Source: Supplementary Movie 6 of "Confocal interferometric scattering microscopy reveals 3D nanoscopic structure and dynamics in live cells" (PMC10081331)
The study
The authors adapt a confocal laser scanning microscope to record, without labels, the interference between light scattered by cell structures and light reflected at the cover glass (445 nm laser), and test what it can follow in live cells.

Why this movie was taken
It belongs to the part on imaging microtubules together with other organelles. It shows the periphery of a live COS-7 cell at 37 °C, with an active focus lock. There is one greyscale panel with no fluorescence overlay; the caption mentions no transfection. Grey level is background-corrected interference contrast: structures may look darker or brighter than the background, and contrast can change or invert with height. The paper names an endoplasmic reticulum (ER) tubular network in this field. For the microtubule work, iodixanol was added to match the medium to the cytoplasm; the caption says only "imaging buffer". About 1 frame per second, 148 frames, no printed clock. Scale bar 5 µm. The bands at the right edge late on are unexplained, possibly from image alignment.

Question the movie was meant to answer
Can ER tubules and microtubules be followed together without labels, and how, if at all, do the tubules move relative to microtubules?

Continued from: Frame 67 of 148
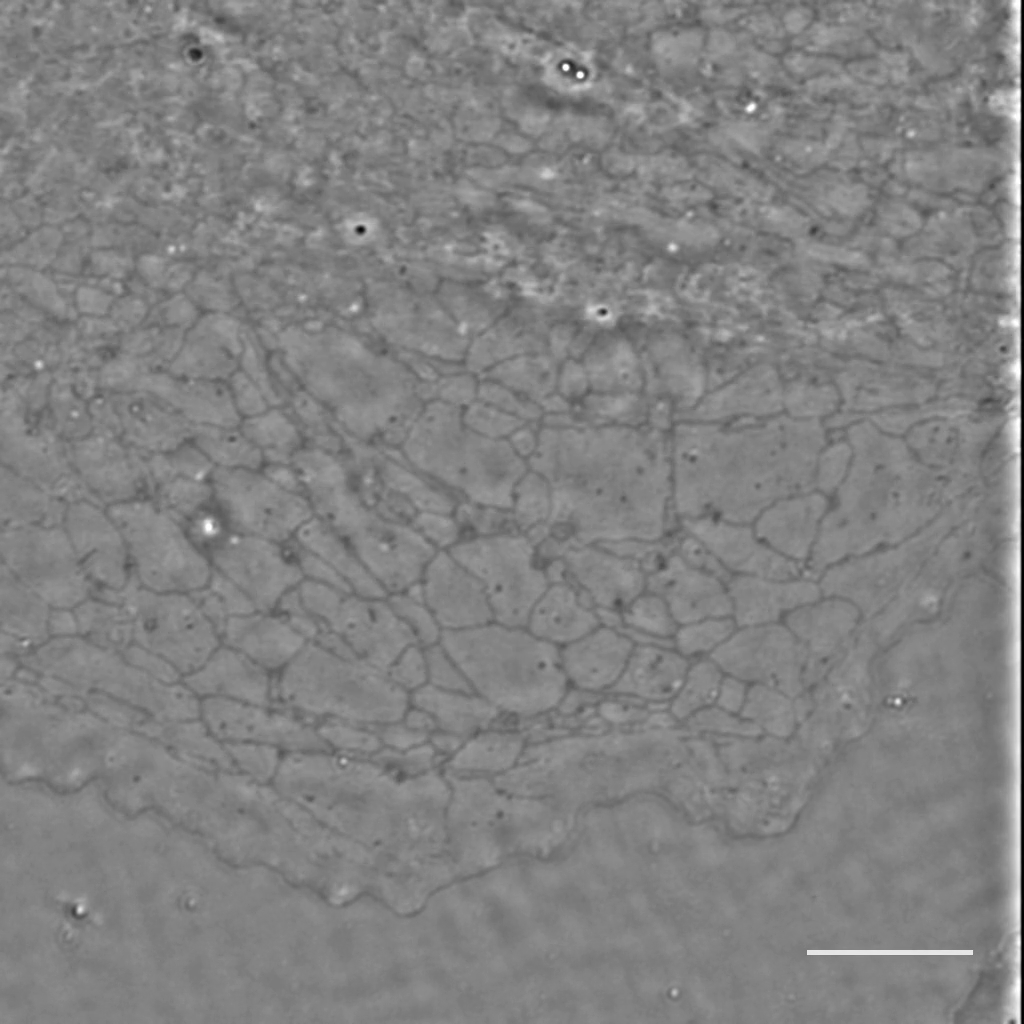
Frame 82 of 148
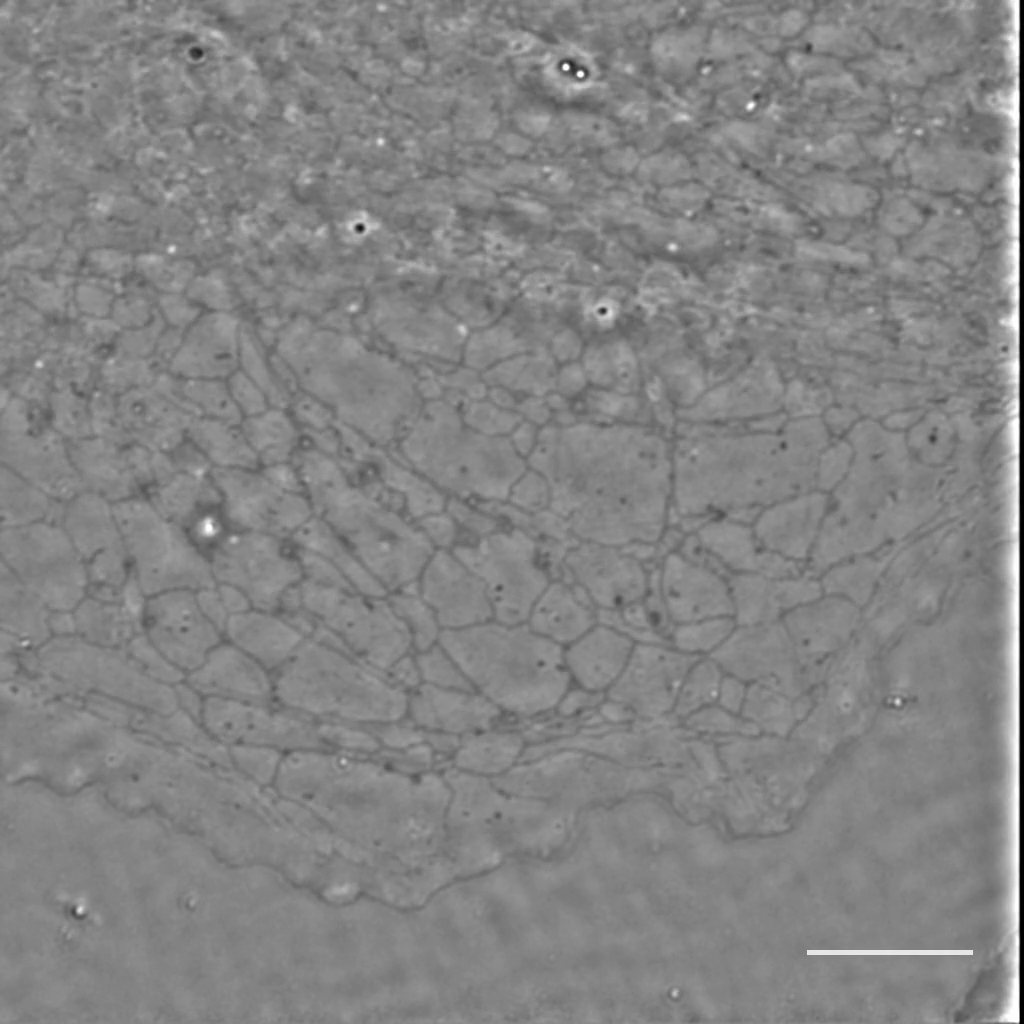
The ER makes several directed extensions. Into the lamellar rim, the tubule that had just sprouted from the outermost mesh lengthens by roughly 3 µm in about 5 s, its free end advancing along a gentle arc, and then stays. A motor sliding along a curved filament fits, because the pace exceeds ordinary microtubule growth; no separate filament is resolved on its path.

From the junction at the margin-side end of the straight tubule between the two largest polygons, a second extension runs toward the cell edge almost in line with that tubule. A compact dark body at its leading end advances about 2 µm in 10 s, in uneven steps of up to 0.5 µm between frames, then slips back about 0.4 µm as the strands behind it become the side of a rounded mesh. Stop-and-go movement and recoil suit pulling against membrane tension. The body could be an endosome or lysosome towing the tubule, as known from other cells, or a swelling of the ER itself.

Along the top of the large polygon nearer the flank, a parallel strand forms within about 2 s, then loses its flank-side attachment and ends in a dark knob, so not every new tubule keeps its junction. At its interior end, the straight tubule splits into a slanted, narrow fork. The lamellar edge holds.

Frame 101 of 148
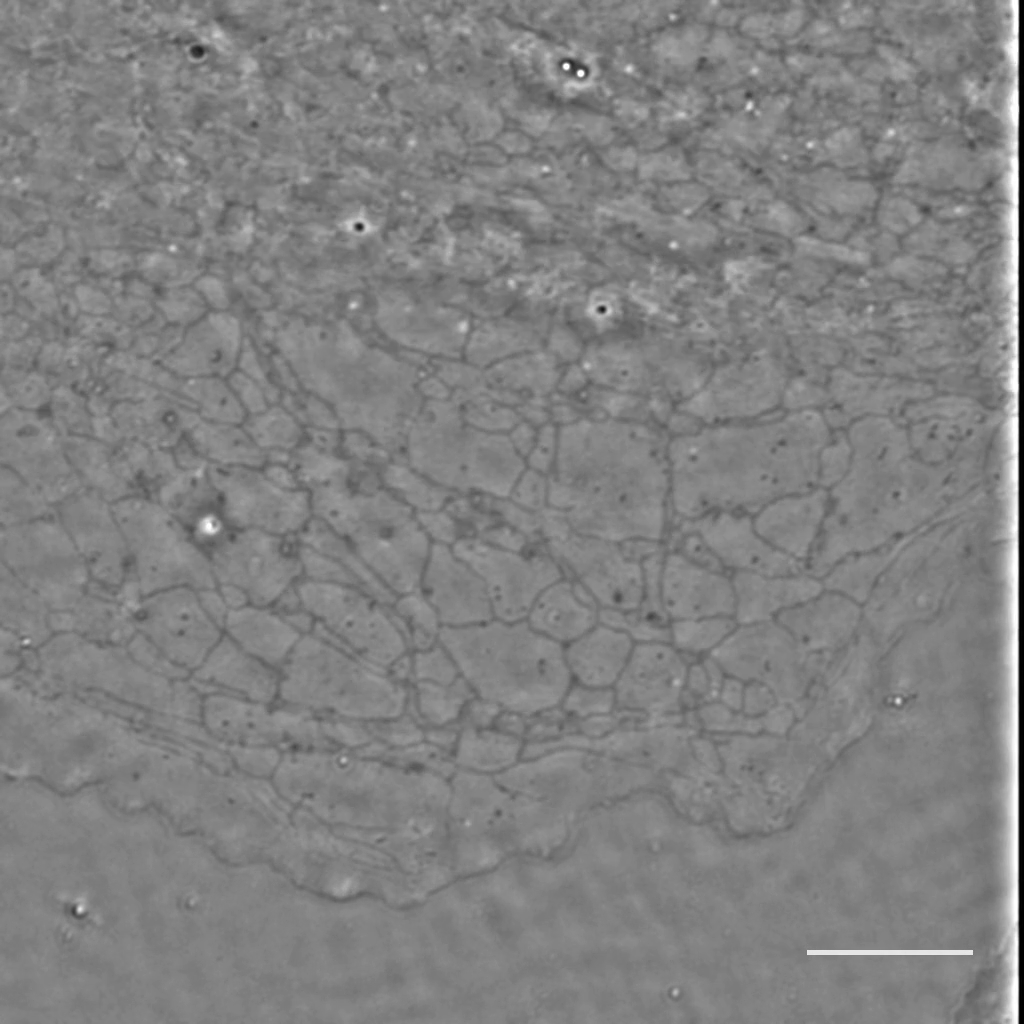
The ER resolves its forked junction into a simpler one, probably because junctions slide and side-by-side tubules merge to shorten membrane under tension. The slanted fork at the interior end of the straight tubule persists for about 10 s, then is gone within a few seconds. The narrow mesh bordering the top of the adjacent large polygon also collapses toward one line, so zipping or fusion is likely, though a strand leaving focus could look similar.

On the other side of the neighbouring large polygon, an almost straight cross-strand becomes distinct, by extension or sliding; no tip is seen.

The strand that extended earlier toward the margin persists and runs straighter, and the dark body stays at its margin-side end. That fits a stabilised tubule held where the body stopped, but does not show what pulled it. In the lamellar rim, several fine, nearly parallel lines become distinct and run toward the cell edge with little branching. They are probably microtubules or actin bundles, perhaps with thin ER among them, and a change in height could also have brought them out.

Near the flank, several dark particles now occupy the small mesh and its outline opens, so a single enclosed body probably did not shape it.

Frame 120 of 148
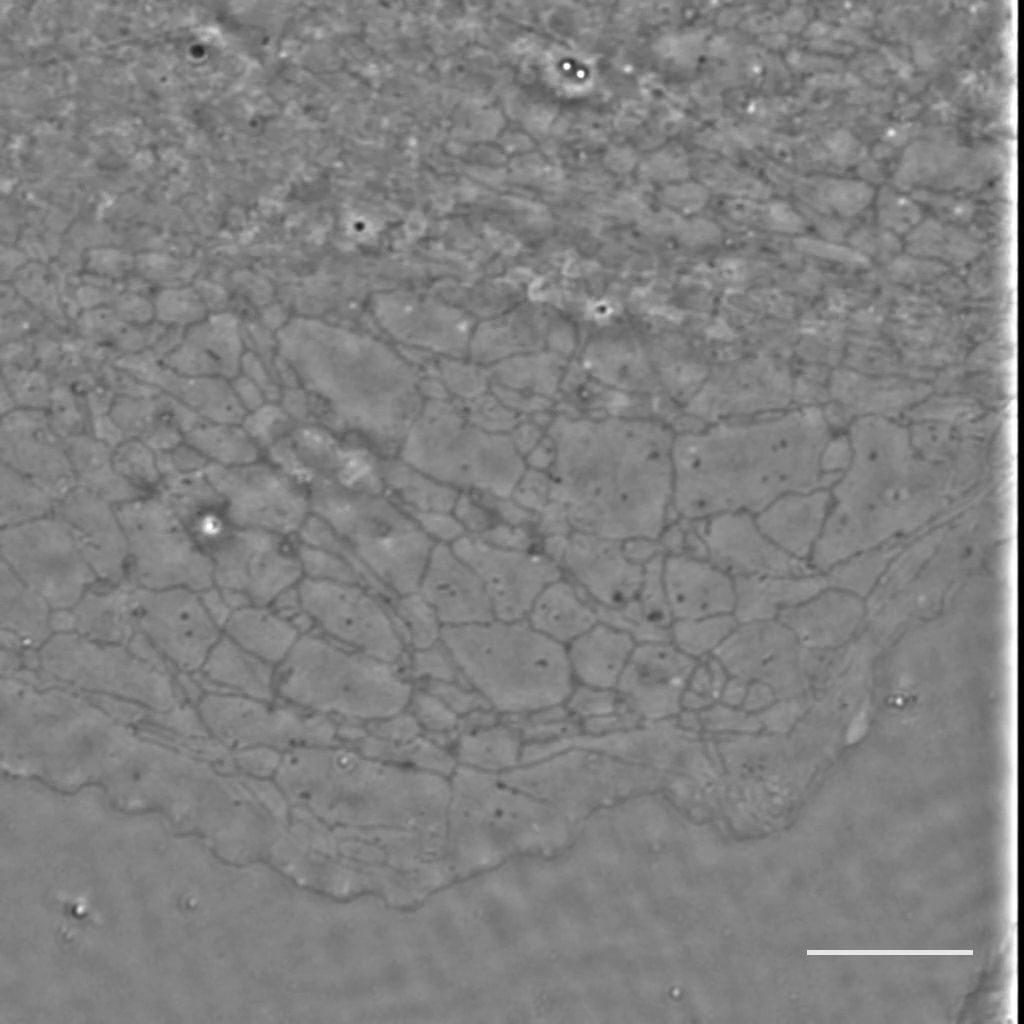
A patch of cytoplasm in the oblique central net changes its scattering while the ER around it keeps its plan. It begins as a faint bright spot, becomes a mottled patch within about 7 s, and then spreads along the slanting tubules to roughly 3 µm, obscuring the strands beneath. Gradual growth in place fits a local height change, such as the plasma membrane ruffling or lifting from the glass, at least as well as an organelle or membrane sheet moving in. Because height can invert contrast, the hidden tubules need not have been lost.

A small bright lens also forms at the cell's flank edge and persists, and the nearby lamella becomes more granular. Both probably reflect local membrane folding, though the overall outline barely moves.

The tubule between the two largest polygons persists. At its margin-side end, the strands separate and a neighbouring mesh becomes rounder, so that junction has probably slid. The straight strand that extended there was therefore less fixed than I suggested. No tubule is seen tracking a separate microtubule.

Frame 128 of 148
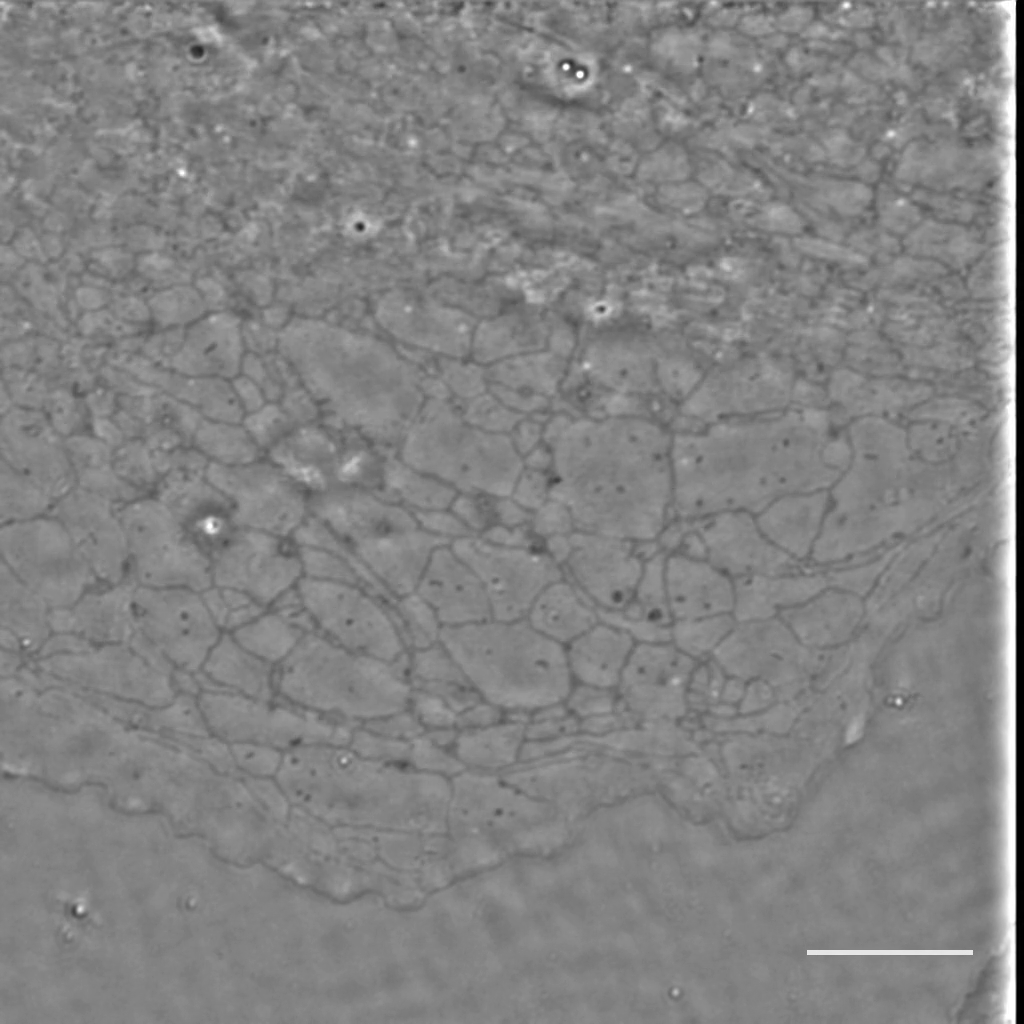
The ER keeps shortening and simplifying small meshes over these 8 s, while the larger polygons and the single tubule between the two largest ones stay in place. Close to the flank lamella, a crowded cluster of tiny meshes loses some of its inner strands and the neighbouring polygon clears. Junctions there have probably slid together and closed loops, although strands rising out of focus would look similar. The small mesh hanging from the upper edge of the large polygon nearer the flank becomes rounder, as expected when tension evens out around a closed loop.

The bright patch in the oblique net stops spreading and breaks into an arc and a separate spot around a greyer centre. An internal change without travel fits a changing local membrane height better than a moving organelle, though a stationary compartment remains possible. The granular texture of the flank lamella also fades, so that folding is probably relaxing. Small particles shift, but none is seen pulling a tubule, and no separate microtubule track is resolved.

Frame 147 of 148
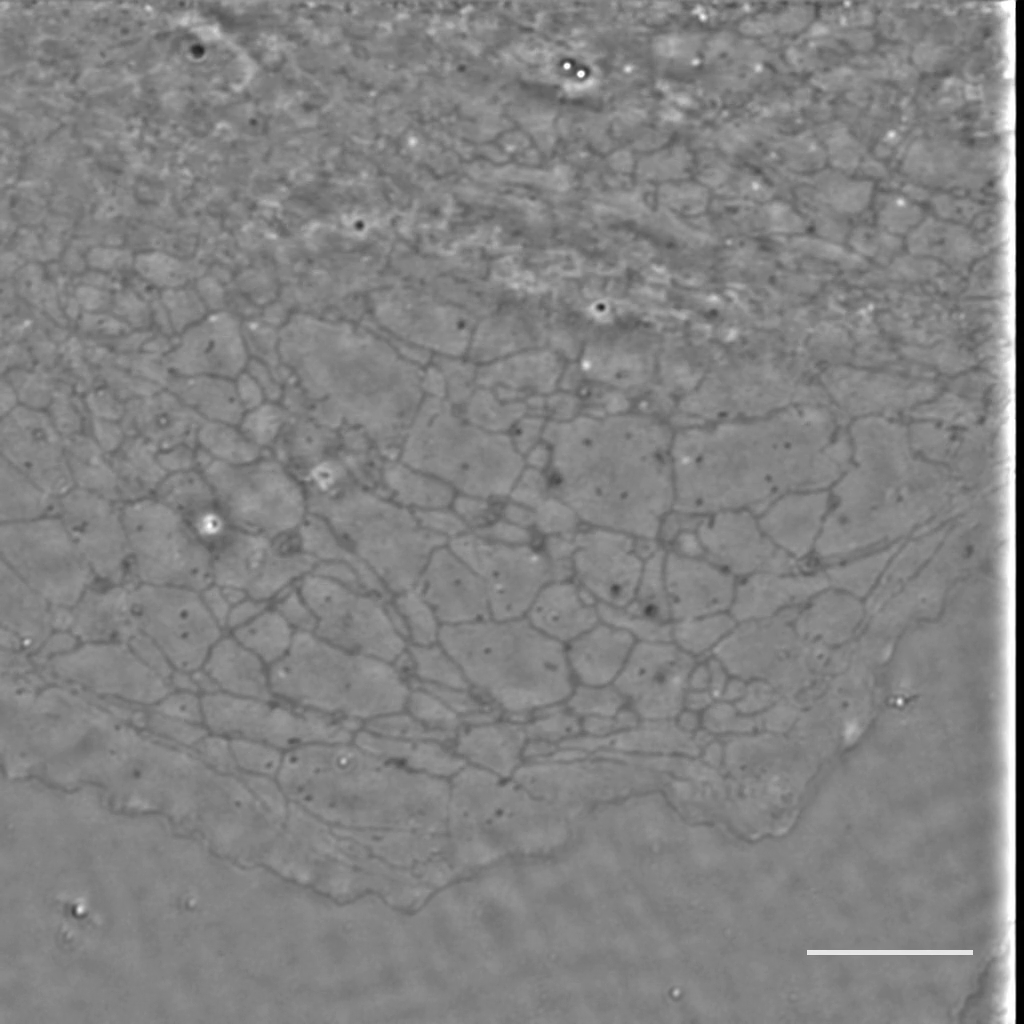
The bright patch in the oblique central net dissolves within about 10 s, and ER tubules become visible again where it lay, including the outline of a rounded mesh beside it. Strands recovered this quickly were probably obscured rather than lost, which strengthens the reading of a passing change in membrane height or a fold. A small, compact bright spot then sharpens at the patch's inner side; it could be a vesicle, perhaps pinched from the fold, or the fold's last remnant.

Elsewhere the ER keeps exchanging small meshes within a stable scaffold. At the inner corner between two large polygons, a small closed mesh narrows toward a fork, probably as its junctions slide, while the single tubule between the two largest polygons stays in place. In the central net, two curved tubules that ran side by side draw closer toward one line, probably by zipping. In the thicker cytoplasm, bright streaky texture extends along the fibre direction, probably reflecting height or bundle changes.

So ER remodelling can be followed without labels here. No tubule visibly runs along a separate filament in these last seconds, and the fast extension early in the movie remains the strongest case for a tubule following a track.

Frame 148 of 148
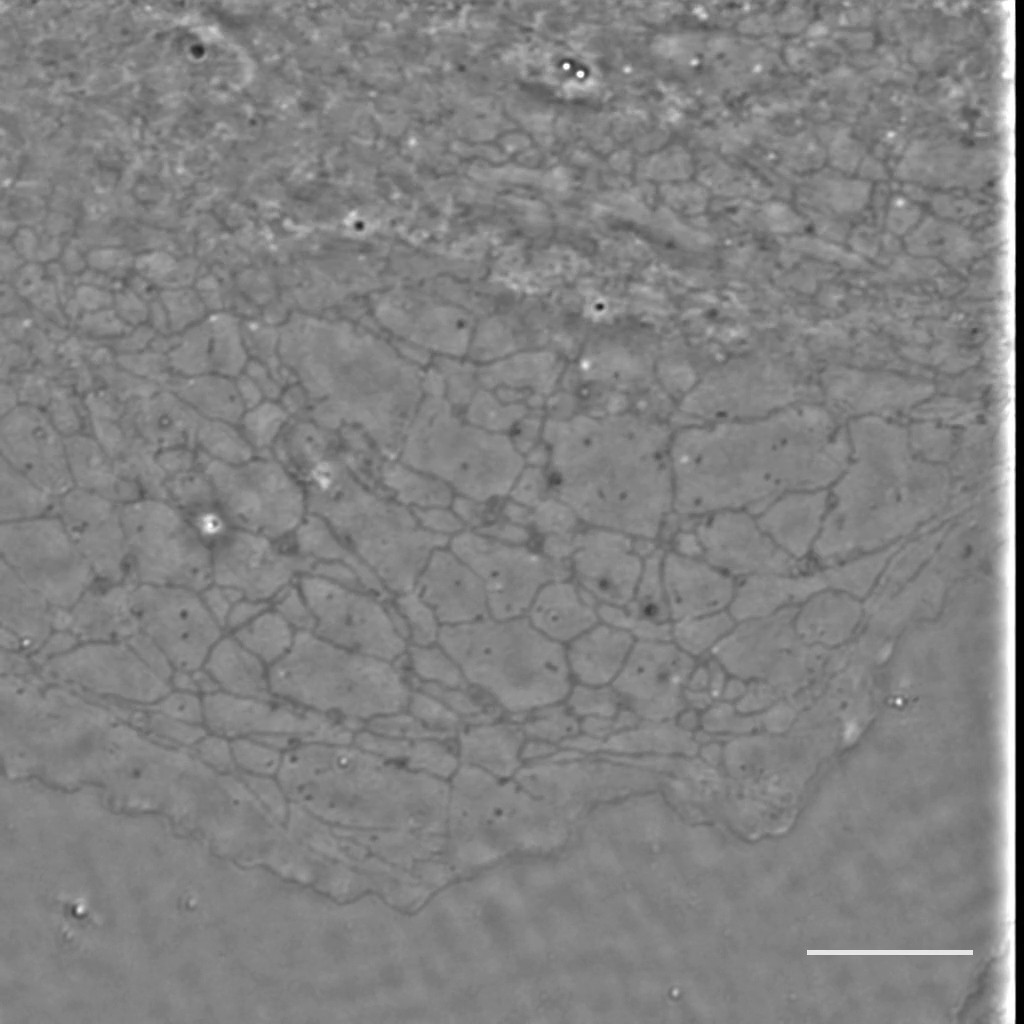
The ER holds its plan over this last second: the main junctions, the large polygons and the tubule between the two largest ones stay in place. In the crowded meshes bordering the thicker cytoplasm, a small loop looks flatter and a neighbouring rounded outline is clearer. These could be quick junction slides or small height changes, and one frame cannot show that they last.

The bright remnant in the oblique net stays put but changes from a ring-like spot to a more irregular one. That slightly favours a leftover membrane fold over the pinched-off vesicle I suggested, although a vesicle changing height would also alter its contrast.

The movie therefore shows a durable ER scaffold whose small meshes open, narrow and merge over seconds, and into which occasional tubules extend with free tips. One of those followed a faint straight line that was there first, which supports sliding along microtubules, but without a tubulin label the filament's identity is inferred.

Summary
The ER in this thin cell margin is a net of membrane tubules joined at three-way junctions. Tension shortens tubules and merges junctions, while, as known from other work, motors, microtubule tips and fusion proteins extend and reconnect them. Over about 147 s the large polygons mostly persist and small meshes open, narrow or close within seconds. The clearest event comes early: at about 12–18 s a tubule in the oblique central net frees its tip, shoots about 4 µm straight toward the margin in about a second, attaches, and stays as part of the net. Near 40–43 s two strands there become doubled. At about 66–71 s a tubule extends some 3 µm from the outermost mesh into the lamellar rim, and at 68–78 s another, tipped by a dark body, advances about 2 µm toward the edge and slips back slightly. The tubule between the two largest polygons thickens and forks at about 10–18 s, is one thin strand by 32 s, forks again near 81 s and is simple by 100 s. From about 102 s a bright patch grows over the oblique central tubules; it breaks up by 127 s and largely clears by 146 s, when tubules reappear. The cell edge barely moves, so the remodelling is local.

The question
Largely yes for the ER, and probably for microtubules. ER tubules can be followed without labels throughout. Very faint, straight, unbranched lines cross two central meshes in the first 12 frames, best seen by averaging, and hold their positions; they are candidate microtubules, though actin bundles would look similar. The tubule that extends at frames 16–19 comes to lie on one of these lines to within about 30 nm. Its straight path, and a speed well above usual microtubule growth, fit sliding along a pre-existing microtubule, the major form of ER movement in cultured cells [PMC7090928], rather than riding a growing tip. This is one event, and no label identifies the filament or the motor. The extensions at frames 67–82 also have leading ends but no resolved track. Junction sliding, zipping and tension explain most other changes.

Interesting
First, extension speeds differ widely: about 4 µm in one frame in the central net, roughly 3 µm in 5 s in the rim at frames 67–72, and about 1.5 µm in 12 s for a rim strand at frames 20–33. Fast sliding and slow tip-attached growth may both be at work. Confidence in the movements is high for the first two and moderate for the third; in the mechanisms it is low. Faster imaging with ER, tubulin and end-binding protein labels, then kinesin-1 inhibition, would test this.

Second, the rim is crossed by only a few strands at the start, gains an ER tubule at frames 67–72, and shows more fine parallel lines from about frame 82 on. ER and microtubules may be entering a stationary lamella. Confidence is high for the tubule, moderate that the fine lines are new and low about their identity. Nocodazole with tubulin and actin labels would help.

Third, the transient bright patch (about frames 103–145) probably reports a membrane fold or a local gap from the glass. Confidence is low to moderate. A plasma membrane dye with TIRF or a z-series would separate this from an organelle.

